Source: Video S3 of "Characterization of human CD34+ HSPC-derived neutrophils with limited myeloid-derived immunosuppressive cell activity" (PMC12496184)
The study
The authors culture human CD34+ stem and progenitor cells into neutrophils in serum-free Stemline II medium, and compare them with neutrophils from human peripheral blood (PMNs) in morphology, surface markers, RNA and protein content, and function.

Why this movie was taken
It is one of four Taxiscan recordings that follow cell movement on uncoated glass, for PMNs and cultured CD16+ neutrophils, each with medium only or with the chemoattractant fMLP. By file order this one shows PMNs from a healthy donor with fMLP added (n = 4 donors); the matching recording of cultured cells is the less likely alternative. Cells were lined up on a 5-micron chip at 37°C before fMLP was added. The images look like transmitted light in a single panel; no fluorescent marker is mentioned for this assay. One image every 30 s for 1 h (121 frames). There is no printed clock or scale bar, and the paper does not say which side of the frame holds the fMLP.

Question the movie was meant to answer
How, if at all, do the cells move over the hour when fMLP is present, and in what direction and how fast?

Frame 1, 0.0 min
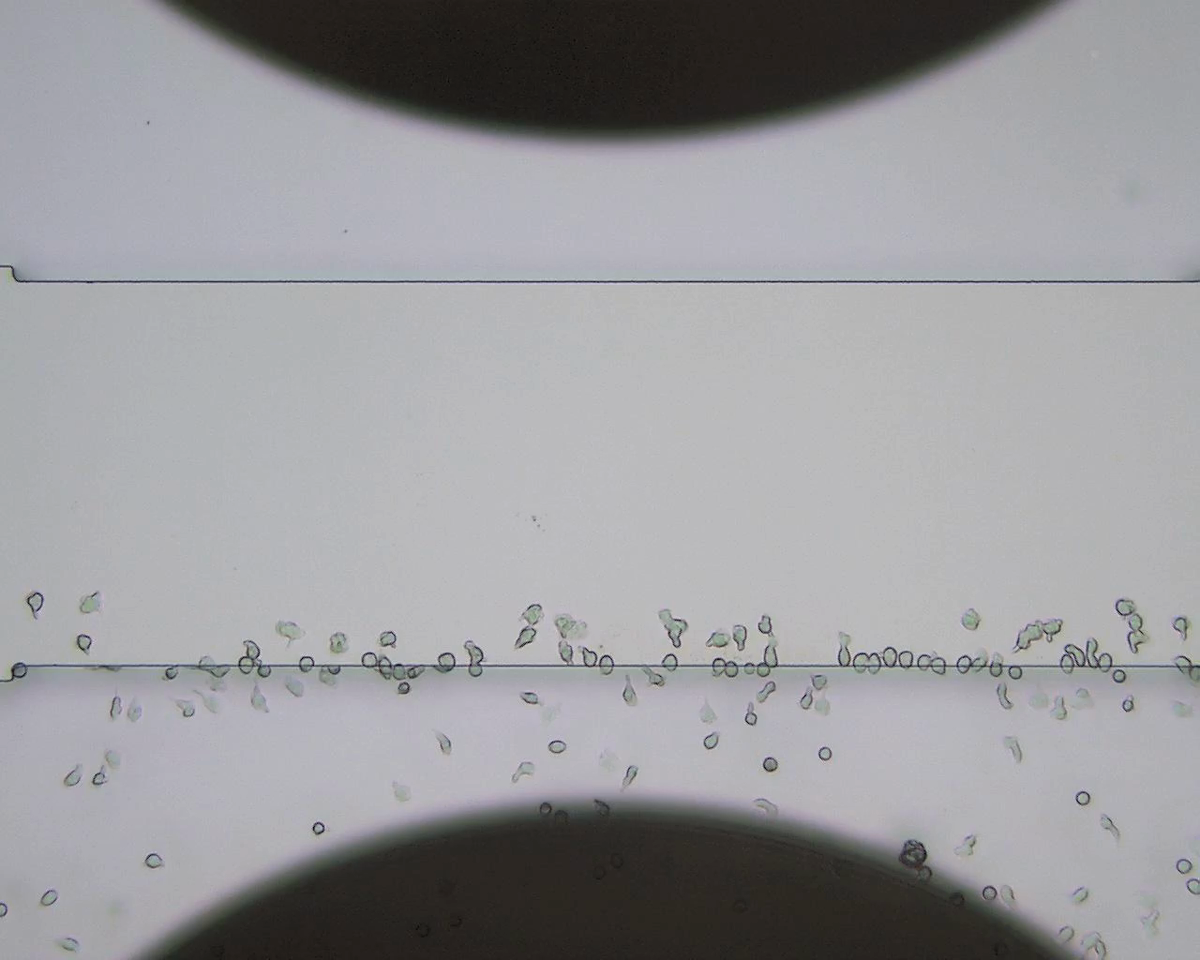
These are most likely human blood neutrophils, short-lived phagocytes that crawl quickly to sites of infection. Their receptor FPR1 binds fMLP, a formyl peptide that mimics bacterial and mitochondrial products. In neutrophils generally, its Gi signalling drives Rac-dependent actin growth at the front, while RhoA and myosin II contract the rear; a gradient biases where that front forms. The Taxiscan chip joins two compartments by a shallow terrace, here 5 microns deep, lower than a round neutrophil, so cells must flatten to enter. Confinement should give them traction even on uncoated glass, with less need for integrin adhesion. The movie asks whether fMLP makes them cross, how straight and how fast.

The population is at its starting line but not uniformly at rest. Many cells are round and sit along the terrace edge beside the loading compartment, while others are already flattened, elongated or lobed and lie up to a few cell lengths inside. The rest of the terrace and the far compartment hold almost no cells. Some cells in the loading compartment are also elongated, so handling, glass contact or early fMLP could have activated them. If fMLP is in the far compartment, as is usual but not stated, cells should advance across the empty terrace.

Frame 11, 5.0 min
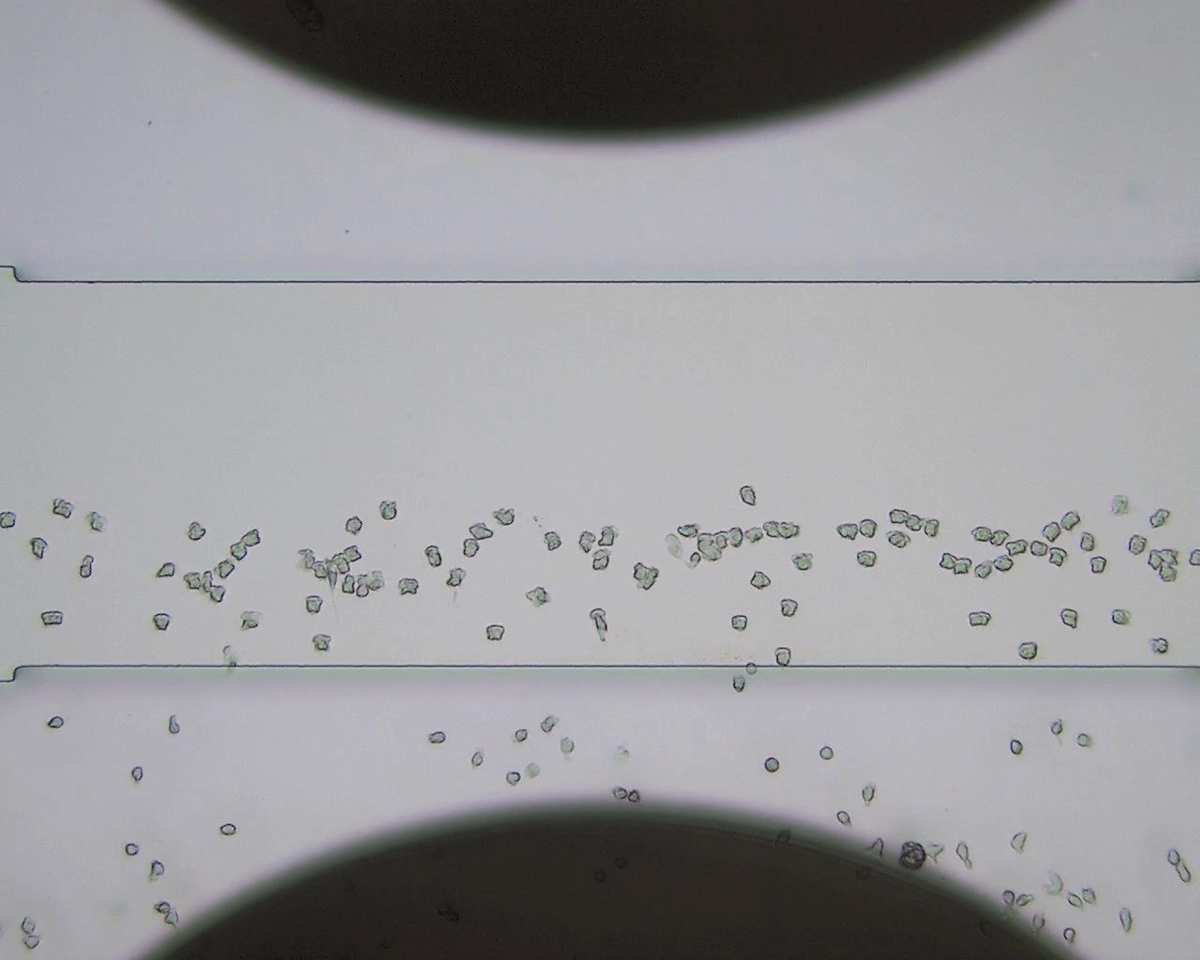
The neutrophils polarise and advance together, which fits chemotaxis toward fMLP in the far compartment. The round cells along the edge have flattened onto the terrace by 1 min, and the population then moves at a fairly steady pace, with its main band about a third of the way across by 5 min. That is roughly 15 µm/min if the terrace is the usual 260 µm or so long, a typical speed for neutrophils.

Many cells are compact and angular, often broad across their path, suggesting wide actin-driven fronts; a few trail narrow tails, probably rears that release slowly. Several round cells in the loading compartment stay put, which argues against bulk flow carrying the others.

Cells near the edge keep entering, so stragglers follow the band while that part of the loading compartment thins out. Shared direction suggests that the cells read a common gradient; LTB4 released by neutrophils could reinforce it, but this movie cannot show that.

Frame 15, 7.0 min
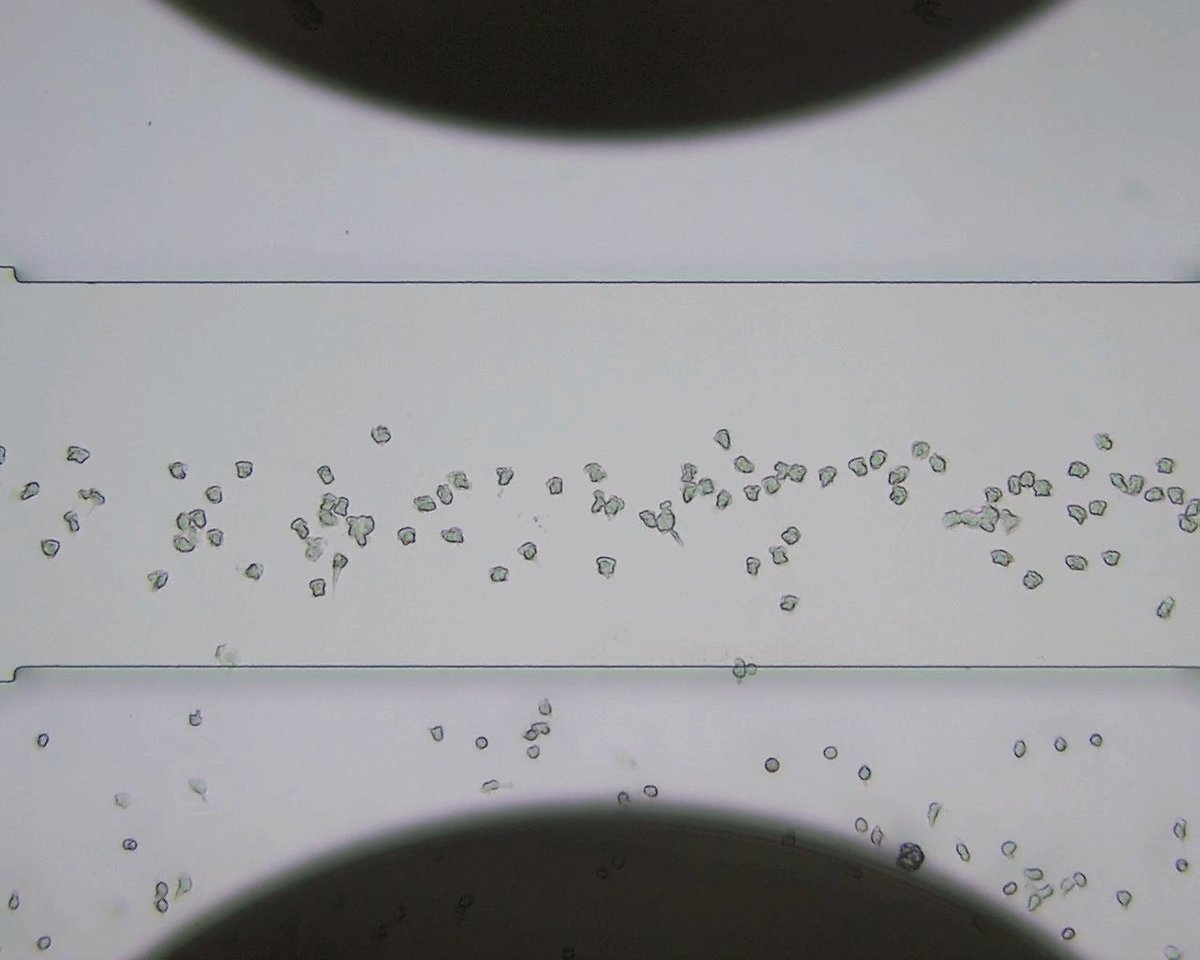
The neutrophils already on the terrace keep crawling toward the far compartment. Well-separated cells at the front and rear of the group advance at similar rates, roughly 18-25 µm/min if the terrace is about 260 µm long. Their brief shape changes and small sideways steps, with little backtracking, suggest that new actin-driven protrusions keep being biased up a shared gradient.

Contact seems to cost some cells time. One row bunches into a tight clump and advances more slowly than free neighbours, and in another cluster a pale, thinly spread cell and a narrow tail appear. Neighbours probably block each other's fronts, or rears detach late; adhesion between cells is also possible.

Recruitment has nearly stopped: the strip just inside the edge has emptied except for one pale, spread cell that stays put, and only one cell is squeezing onto the terrace beside a stationary round one. Many cells remain in the loading compartment, some changing shape or shifting without a common direction, so the gradient may be too shallow there to guide them.

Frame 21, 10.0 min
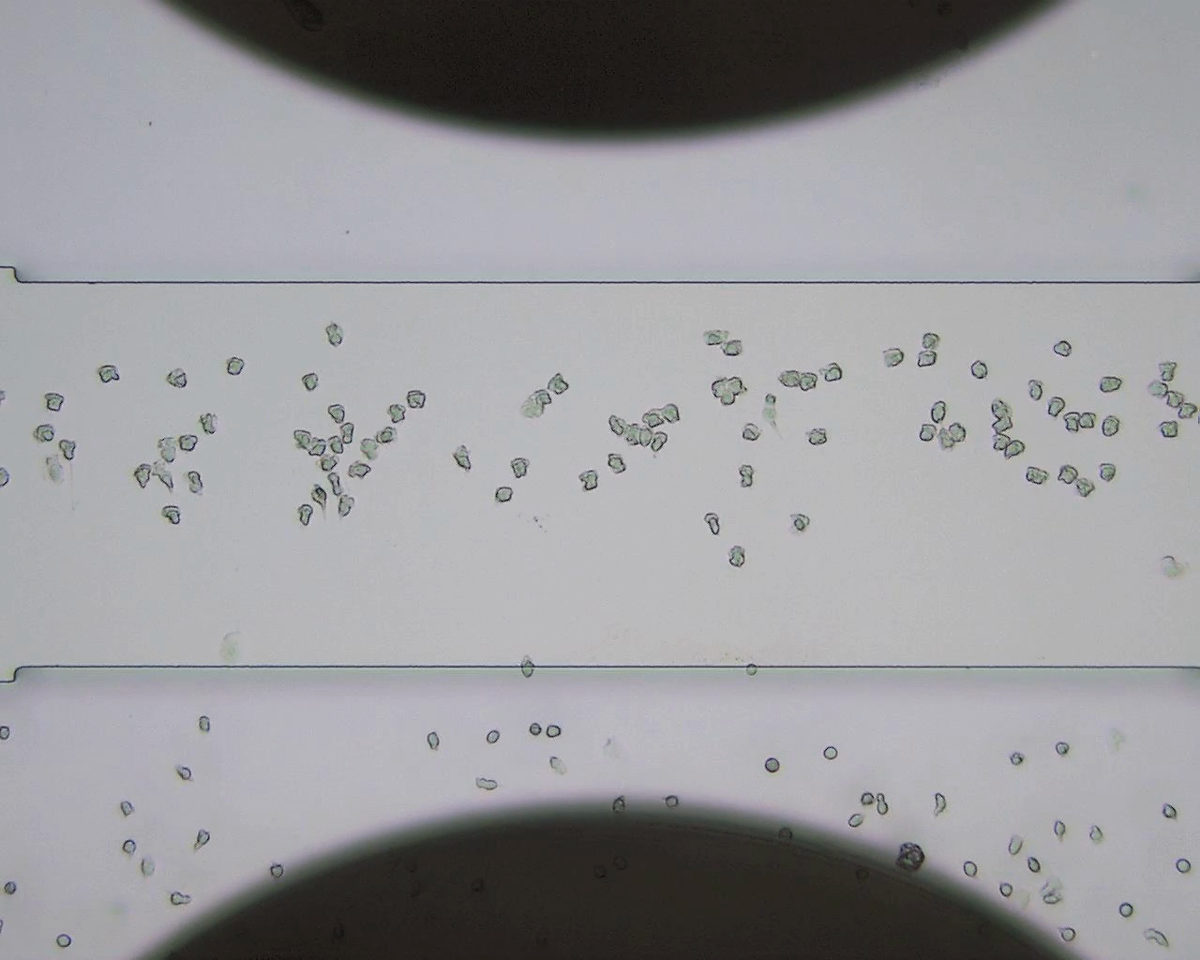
The neutrophils keep climbing toward the far compartment, which suggests the guiding cue still spans the terrace. The leading cell and the late entrant, which left the edge at 7 min, both advance almost straight at about 23-25 µm/min on the assumed 260 µm length. The main band makes about 18 µm/min and is now nearly two-thirds across. None of the band has reached the far edge.

The clumps are short-lived. The slow row rounds into a tight rosette at 9 min, then splits into smaller groups that move on, while new clusters form elsewhere. That favours crowding or weak contact over stable adhesion.

Pale, spread cells fall behind: one slows after a collision, then narrows and moves again, while another stalls on a long tail. Probably their fronts lose polarity or their rears fail to release; myosin II normally drives that retraction. Entry remains rare. One cell has crept from a small group in the loading compartment to the edge, while the round cell already there has not moved.

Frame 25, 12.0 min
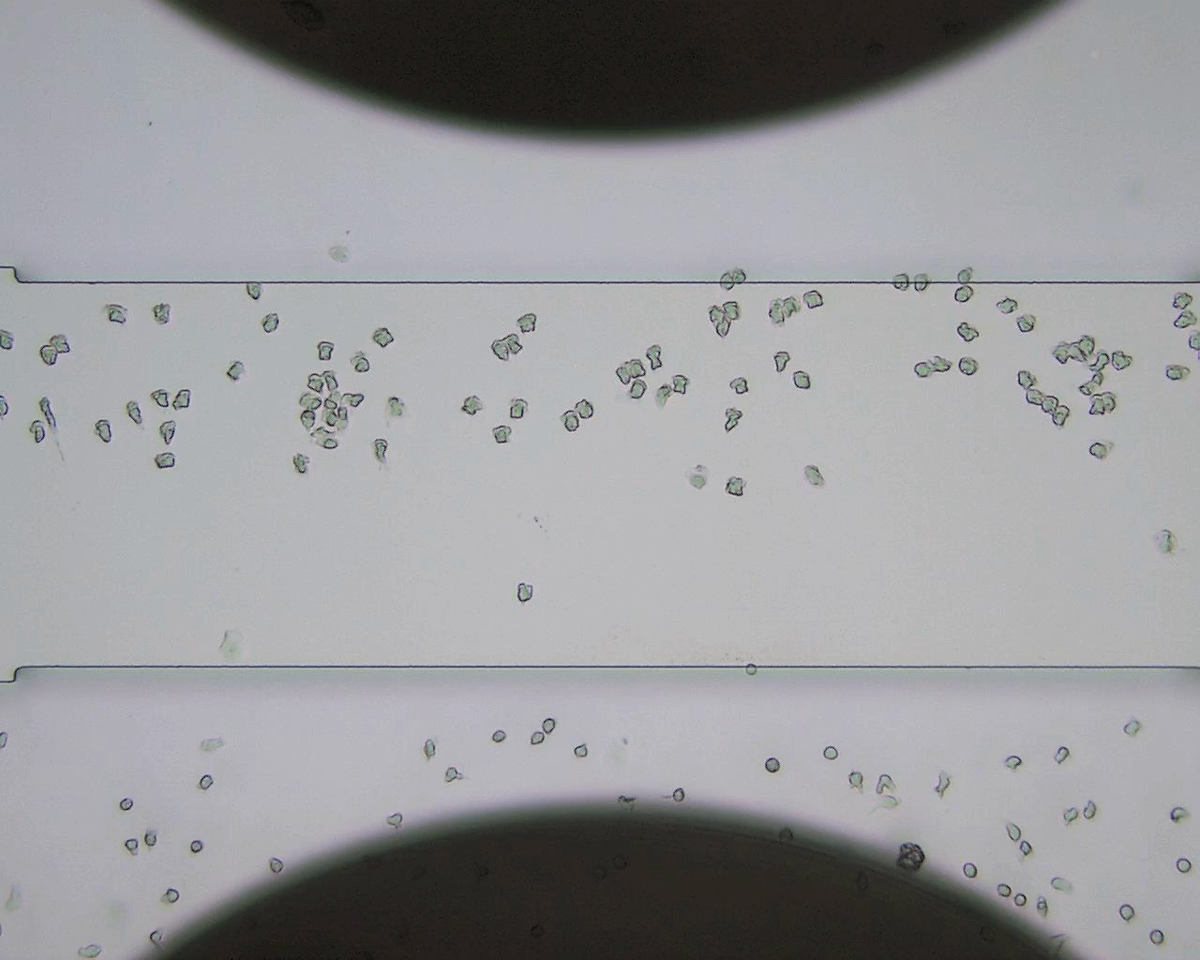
The neutrophils are beginning to finish the crossing. The leader reaches the far edge at about 11 min and crawls on into that compartment, becoming pale and spread, perhaps partly because it leaves the focal plane. Several more cells straddle the edge by 12 min. They look rounder there, probably as the 5-micron ceiling releases them. Reaching the edge does not stop the leader, but one cell cannot show whether it still senses a gradient beyond it.

Free cells keep up roughly 20-27 µm/min, on the assumed 260 µm length. The newest entrant leaves the starting edge at 10.5 min and joins them at about 23 µm/min, so the cue still works at the start of the terrace. In contrast, a loose group tightens into a ring-like cluster that advances at about 14 µm/min, again suggesting that contact hinders polarity.

The pale, spread state looks reversible: the tailed cell that had stalled retracts, compacts and moves on, while two compact stragglers turn pale as they advance.

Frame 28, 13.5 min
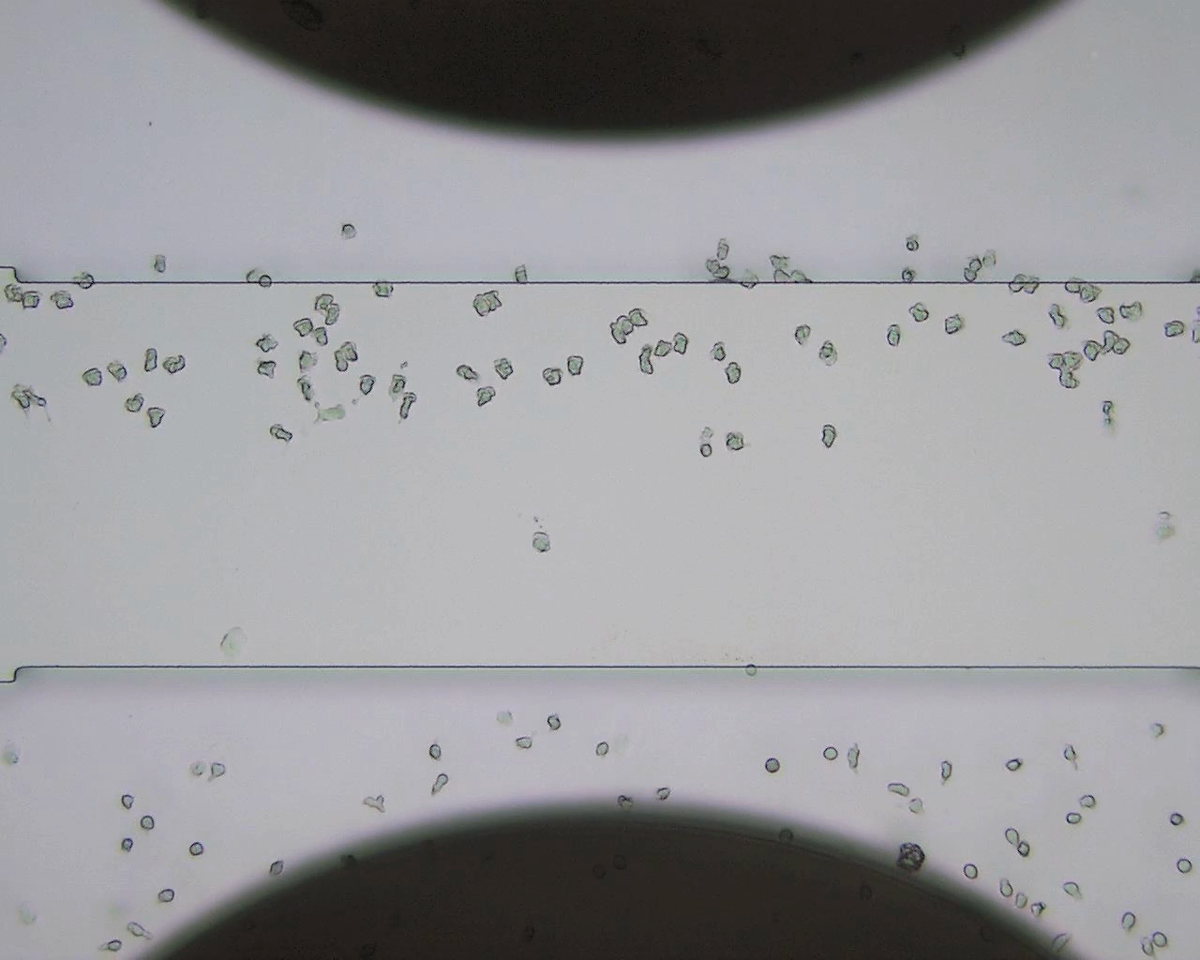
The neutrophils now reach the far edge in numbers, and those crossing it lose their brisk, straight advance. Cells still on the terrace make about 22 µm/min, on the assumed 260 µm length, and so does the lone late entrant. Beyond the edge, the leader creeps forward until 12.5 min, then rounds and nearly stops about 35 µm out. Several followers gather just past the edge, some barely moving. They may be losing the steep gradient, the ceiling that gave traction, or both; climbing out of the shallow gap would also hide some motion from this view.

The ring-like cluster loosens and opens around an empty centre, its front cells moving ahead and a pale, spread cell left at the rear, so these contacts are again temporary. Other pale stragglers narrow and become compact, while one compact cell spreads and then narrows onto a tail, supporting a reversible loss of polarity. No new cell enters, and the round cell at the starting edge remains inactive.

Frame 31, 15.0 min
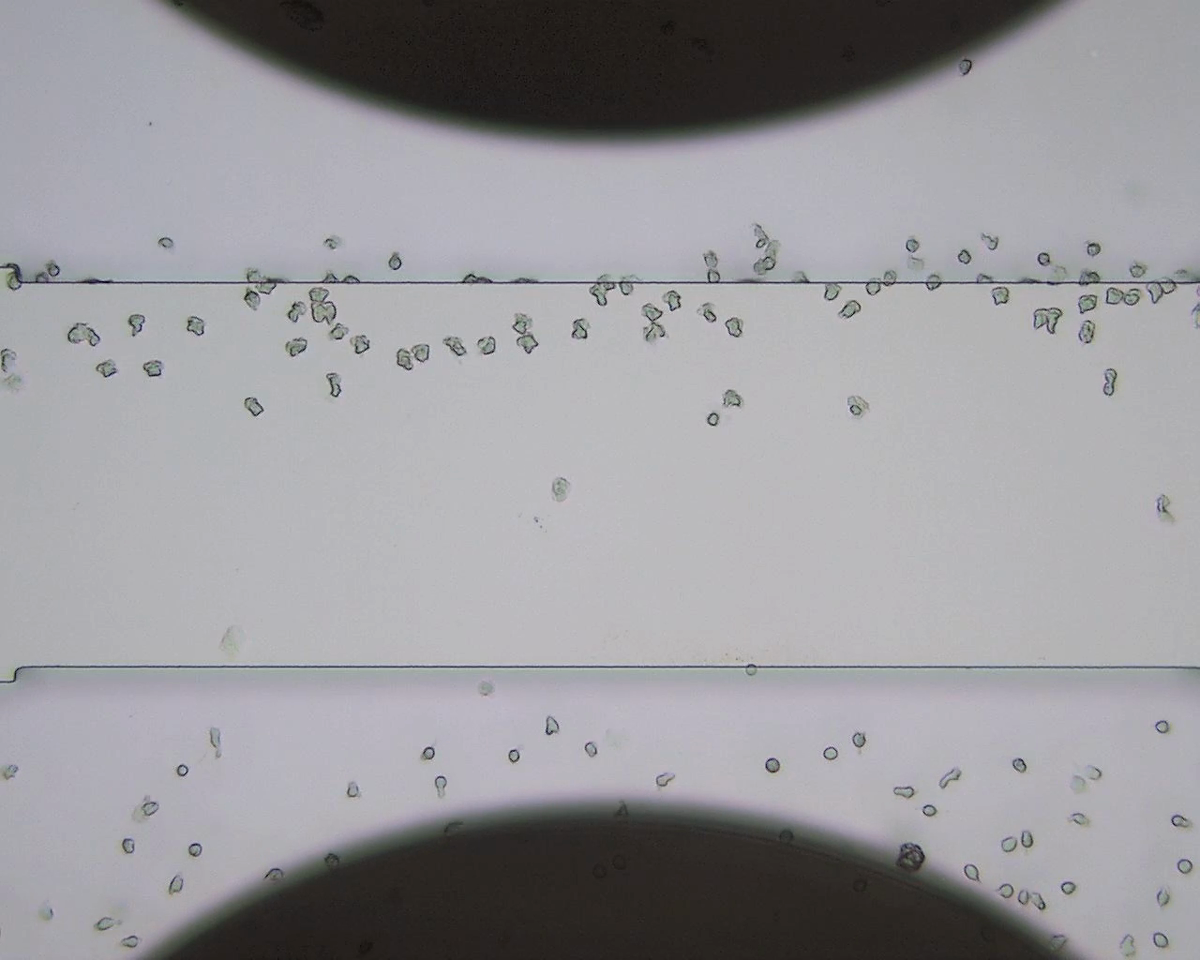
The neutrophils continue to climb the terrace, but after crossing they scatter along the far edge instead of pressing on. The lone late entrant still makes about 26 µm/min, on the assumed 260 µm length, so the cue remains strong there. Just past the edge, several cells become thin, drawn-out caps along the step. They are probably spreading on its side wall, partly seen end-on, which would make them look stalled. The former leader turns pale, elongates and drifts slightly back toward the terrace, fitting a weaker or flatter gradient outside.

The pale cell at the rear of the ring pulls in its long tail, compacts and advances at roughly 12 µm/min. This supports delayed rear release, probably resolved by myosin II contraction. The rest of the ring breaks into smaller, changing groups.

In the loading compartment, a pale cell creeps toward the terrace at about 16 µm/min, so late recruitment may not be over. Another stays spread and nearly still just inside the starting edge.

